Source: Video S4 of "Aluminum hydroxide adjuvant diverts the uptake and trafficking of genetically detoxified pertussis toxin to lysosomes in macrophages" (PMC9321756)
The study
The authors add particles of the vaccine adjuvant aluminum hydroxide (AlOOH) to mouse RAW 264.7 and human U-937 macrophage-like cells, and study how the cells interact with the particles and what happens to a pertussis vaccine antigen given with or without them.

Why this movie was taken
It is part of the basic description of cells meeting antigen-free, fluorescently labelled particles. U-937 cells, normally made adherent with PMA, were given SiR-actin for 4 h (white/grey, reports actin), then AlOOH stained with lumogallion (AlOOH-lumo, green) for 5 min at 37 °C before imaging. No inhibitor or antibody was added. Left panel: a whole cell with parts of neighbours; right panel: enlargement of the boxed area at the cell's edge. Each frame is a single confocal section, so objects can move in or out of the plane. One frame every 10 s; printed clock from 00:00:00 to 00:16:40 h. Scale bars 5 µm (left) and 1 µm (right).

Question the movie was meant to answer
What do the cell surface and its actin do near the particles, and what happens to the particles over time?

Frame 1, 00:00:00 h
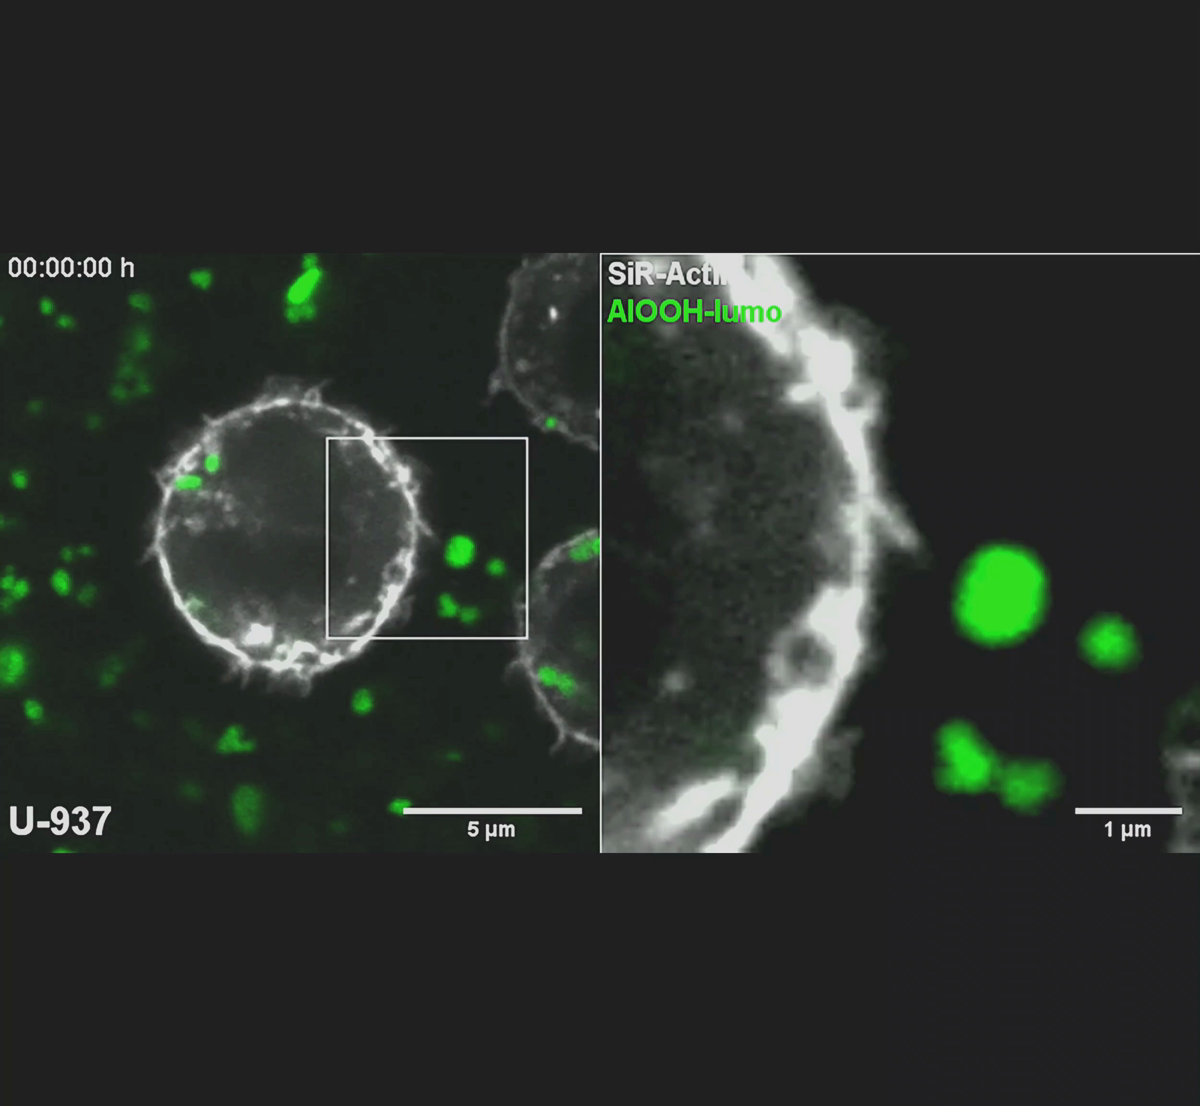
The U-937 cell is a human monocytic line, normally pushed by PMA toward an adherent, macrophage-like state. Its membrane is supported by an actin cortex that can polymerise locally into filopodia, ruffles and phagocytic cups. In macrophages generally, such protrusions touch and capture particles, and actin then drives the membrane around them and clears once the phagosome is sealed. Lumogallion reports the aluminium of the adjuvant. SiR-actin reports filamentous actin, though it is jasplakinolide-derived and may slow turnover somewhat. With no inhibitor or antibody present, the movie asks whether the cell reaches out to bare AlOOH, and whether particles are only bound or also drawn in.

At this moment the cell is rounded in section, with a continuous cortex thickened in patches and studded with short spikes. One spike, just under 1 µm long, points toward a roughly 0.9 µm particle but stops about 0.4 µm short, so contact is not visible in this plane. Smaller particles lie beyond it. Beneath the cortex, actin surrounds a small compartment with no particle signal, perhaps a macropinosome or a folded ruffle. Elsewhere, particles already lie inside the actin outline of this cell and a neighbour, suggesting uptake during the preceding five minutes, although one section cannot exclude deep surface pockets.

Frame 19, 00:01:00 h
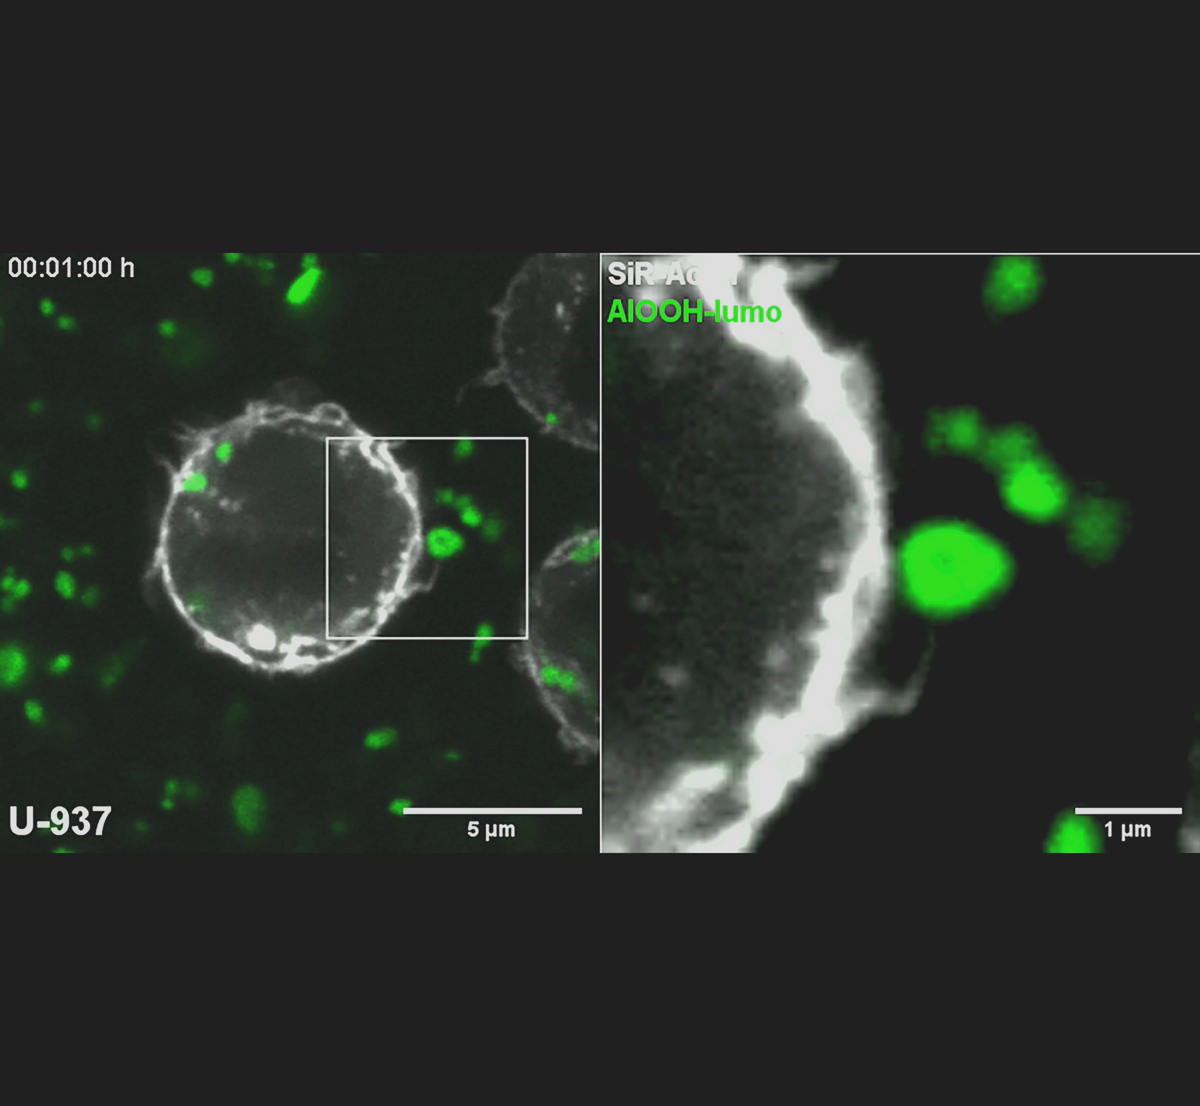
The cell appears to catch the particle with the spike and bring it to its surface. Within 10 s the spike meets the particle. It then shortens into a broad fold over the next 20 s, and the gap between particle and cortex falls from about 0.75 µm to 0.1 µm or less. The net approach, roughly 0.6 µm in a minute, would suit a filopodium drawn back by retrograde actin flow, probably with myosin pulling. Diffusion could also have delivered the particle, but smaller free particles come and go within 10 s while this one stays by the cell, which favours a tether. Its changing outline probably reflects tumbling or movement through the section.

The fold flattens back into the cortex, and no actin cup surrounds the particle, so this looks like binding rather than uptake so far. From about 30 s the cell grows a second thin protrusion just beside the site, and by one minute it curves toward the particle without visibly touching it. The small actin-ringed compartment has also disappeared from this plane.

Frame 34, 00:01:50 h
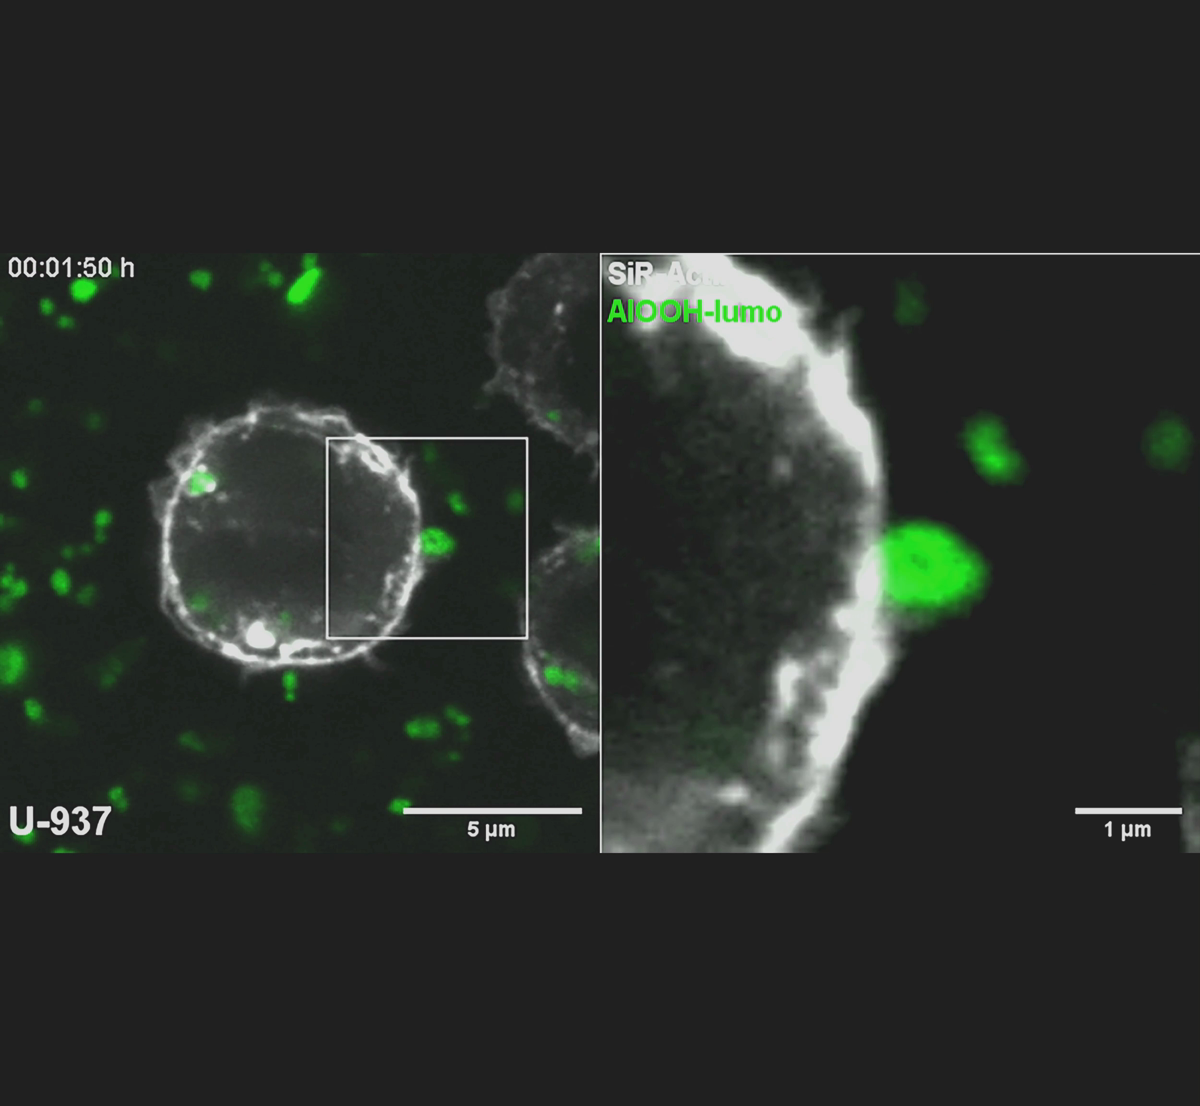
The cell now holds the particle flush against its cortex, so loose attachment has become close contact. The second protrusion bends toward the particle, reaches its underside by about 01:20 to 01:30, then folds down and merges into a thickened cortex just beside it by 01:50. Meanwhile the particle moves only another 0.2 to 0.3 µm inward, closing the gap until the lumogallion and SiR-actin signals overlap at their edge, within the blur of the microscope. The protrusion may have helped press the particle down, but adhesion spreading along the membrane could do the same. Smaller particles nearby still drift in and out, which supports the idea that this one is bound.

The cortex beneath the particle stays thin, with no encircling arms, so uptake has not visibly begun. An actin-lined fold or compartment appears under the neighbouring cortex. On the opposite side, bright actin patches now border a particle inside the cell outline, perhaps actin on a phagosome or simply a deep surface pocket.

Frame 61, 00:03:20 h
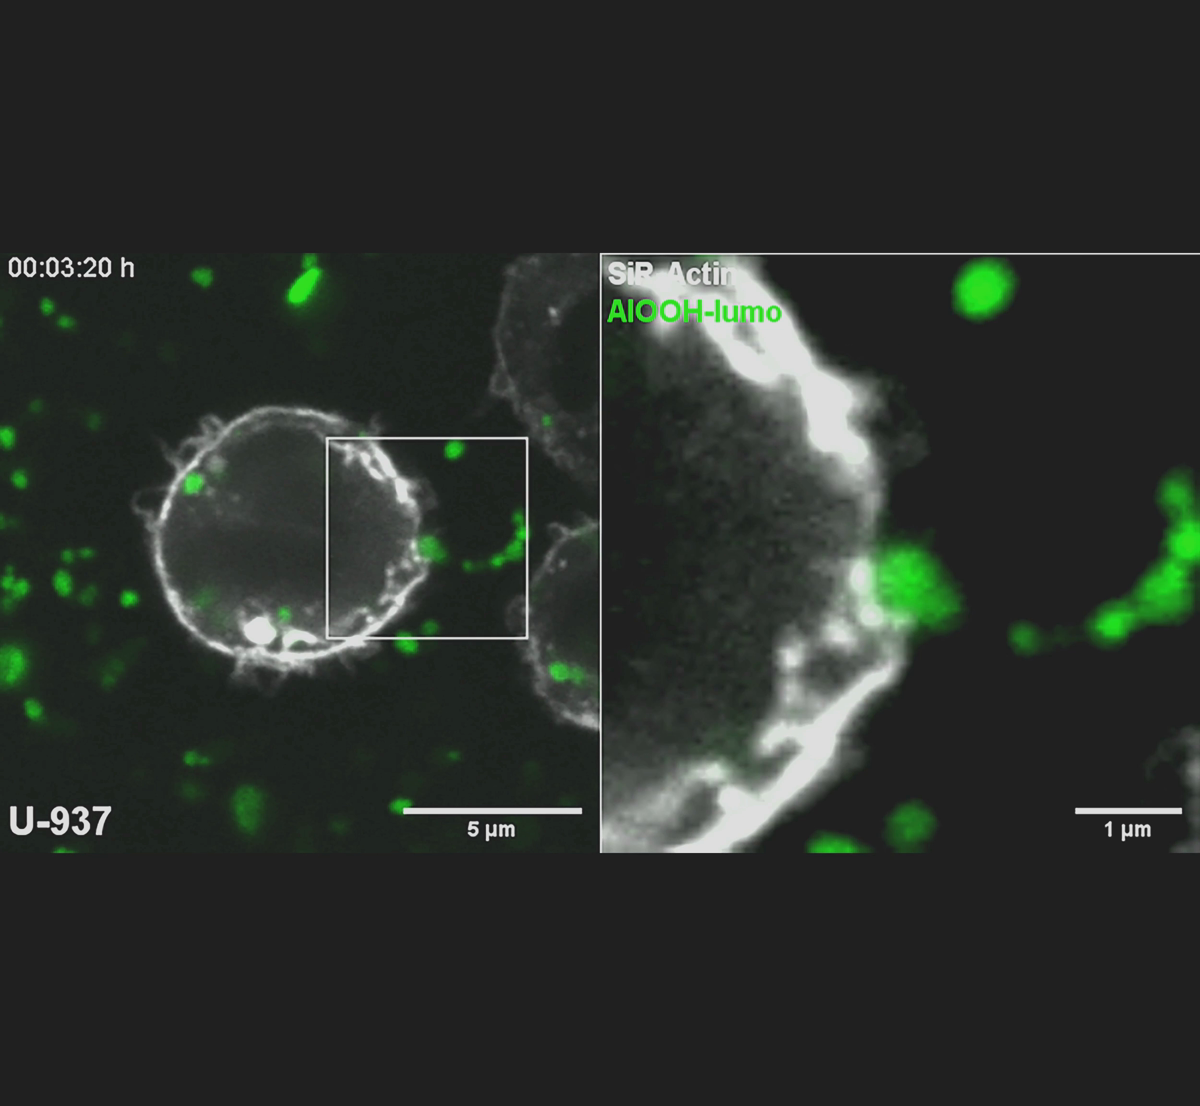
The cell is remodelling the surface beside the bound particle, beginning what may be a one-sided attempt to wrap it. From about 02:00 SiR-actin overlaps the particle's lower flank, and by 02:30 to 02:50 the adjacent cortex has pushed out about 0.4 µm as a lip along its underside. Branched actin assembly would suit this broad shape. By 03:20 the lip has partly drawn back and bright actin spots lie at the particle's base, but its far side stays bare and no matching arm forms opposite. The particle moves only about 0.15 µm inward, so it remains bound rather than engulfed in this plane. Its visible lumogallion nevertheless falls by about 40%, while immobile particles in the same field keep their signal. It is therefore probably tilting or sliding partly out of the section as the surface beside it moves, rather than losing aluminium or dye.

Behind the lip, the layered actin opens around particle-free gaps, probably a folded ruffle or forming macropinosomes. A beaded aggregate appears farther out without visible actin linking it to the cell. Across the cell, the actin patches bordering the inner particle have largely gone, consistent with actin clearing from a phagosome, though a change of plane would look similar.

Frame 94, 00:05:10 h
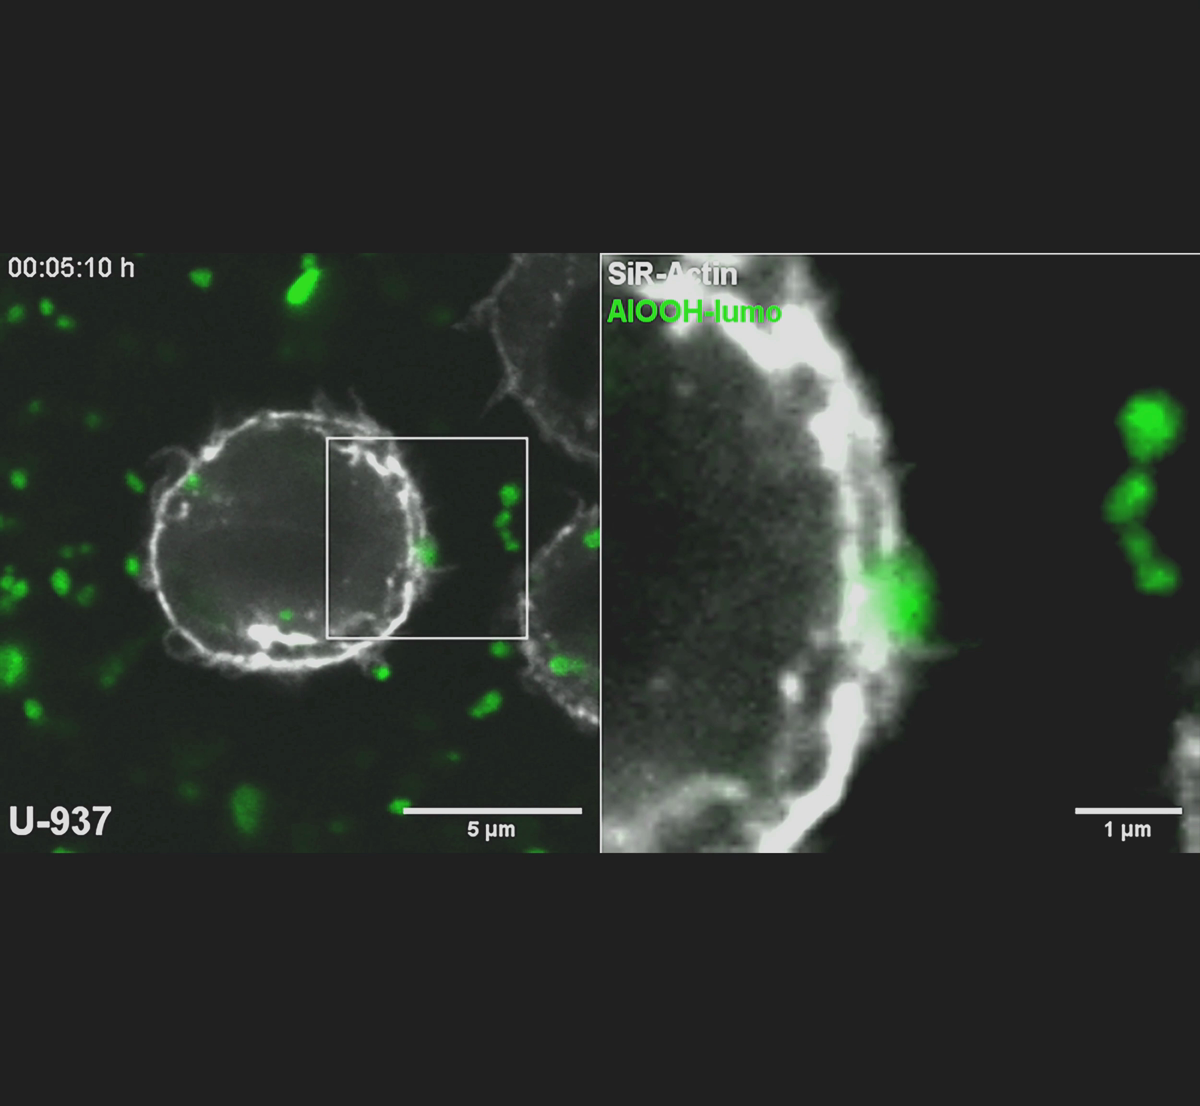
The cell is now raising its surface on both sides of the bound particle, so the earlier one-sided lip looks more like the start of a shallow cup. From about 03:50 a hollow, actin-edged fold rises on the previously bare flank. By 04:30 to 04:50 it has filled into a sheet outside the cortex, and fainter actin rises on the opposite flank. By 05:10 two parallel actin layers run up to the particle, SiR-actin overlaps its inner half, and a thin spike projects beside it. The particle's outer edge moves inward only about 0.2 to 0.3 µm, so the membrane's advance probably accounts for much of the embedding, although lumogallion dims by a further quarter to 04:40, so part of the particle may also have left the section. The outer face remains uncovered here, so engulfment is incomplete. Ruffles sweeping through the section could look similar.

Farther along the same cell's edge, a protrusion catches a second particle more plainly. At 04:10 a thin actin spike meets a faint particle about 1.3 µm from the dense cortex, and actin sheets join it by 04:40. The particle brightens as it comes into the section at 04:50 and lies about 0.75 µm from the cortex by 05:10, moving in as the protrusion shortens. That is what pulling by retrograde actin flow would produce, probably with myosin, though no motor is reported here.

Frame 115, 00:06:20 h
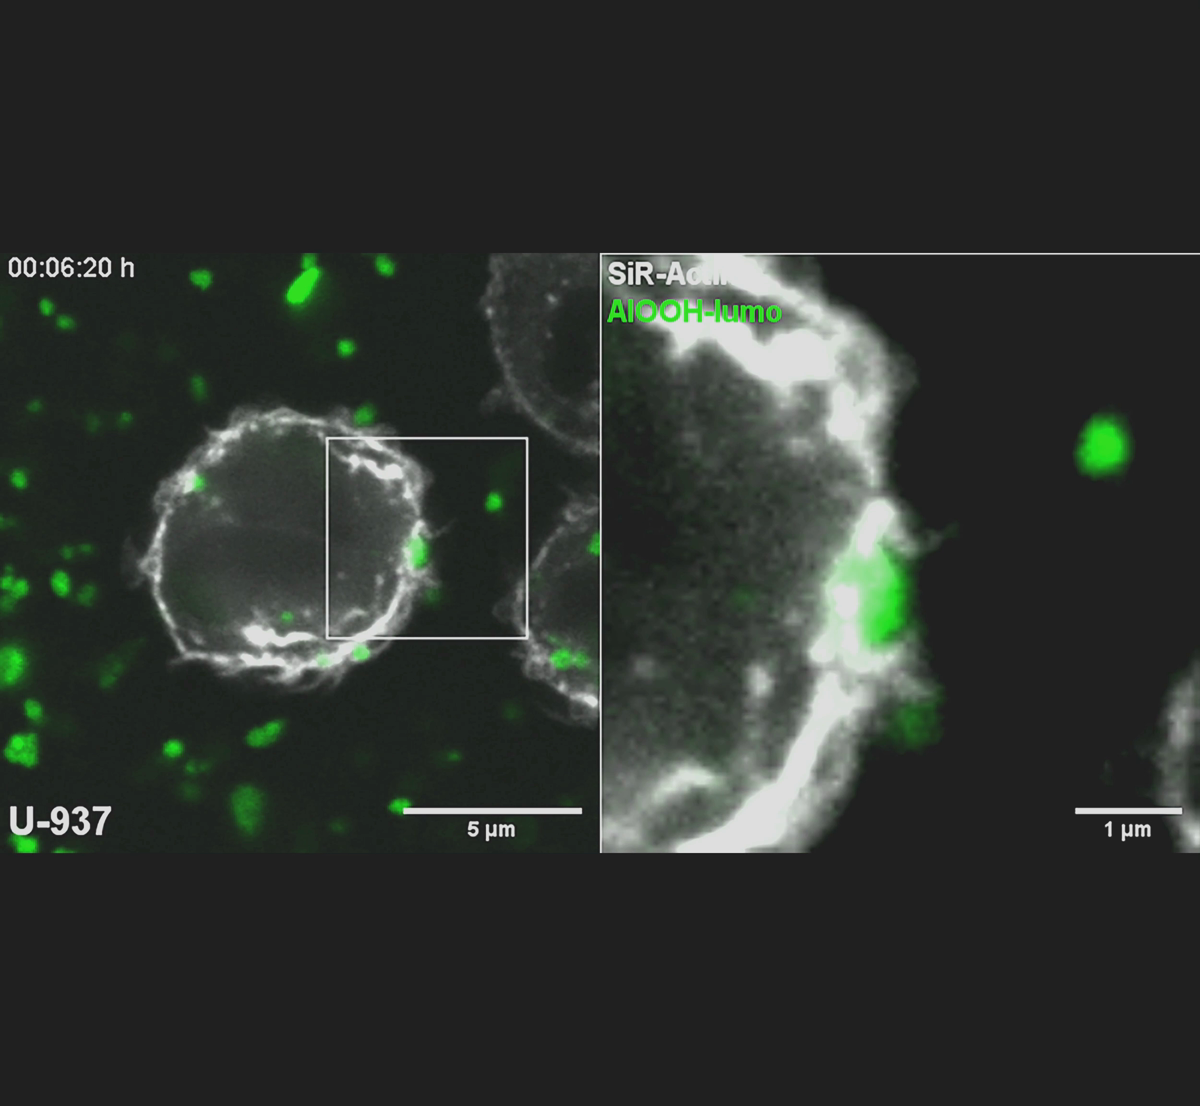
The cell is deepening its partial cup, with strong actin assembly around the bound particle. Until 05:30 the particle still protrudes, but at 05:40 SiR-actin thickens behind it and rises along both flanks, while the parallel sheets on one side merge toward a single layer. By 06:00 an actin-rich shoulder caps one end. By 06:20 bright actin spots sit about 0.2 µm deeper than the former cortex, and the particle's outer face has moved inward by a similar distance, nearly flush with the cell outline. The indented base suggests the particle is now sinking in as well as being covered. Branched actin probably drives the flanks, perhaps with myosin pulling inward. No continuous actin closes over the outer face in this plane, so sealing is not shown.

A smaller particle appears at a ragged protrusion beside the cup, perhaps newly captured. Farther along the cell edge, the protrusion holding the second particle shortens fully and brings it from about 0.75 to 0.15 µm from the dense cortex. The particle never loses contact with actin from 05:30 and lies among folded actin sheets by 06:10. The pull, about 0.7 µm per minute, shows that capture is not confined to the first site.

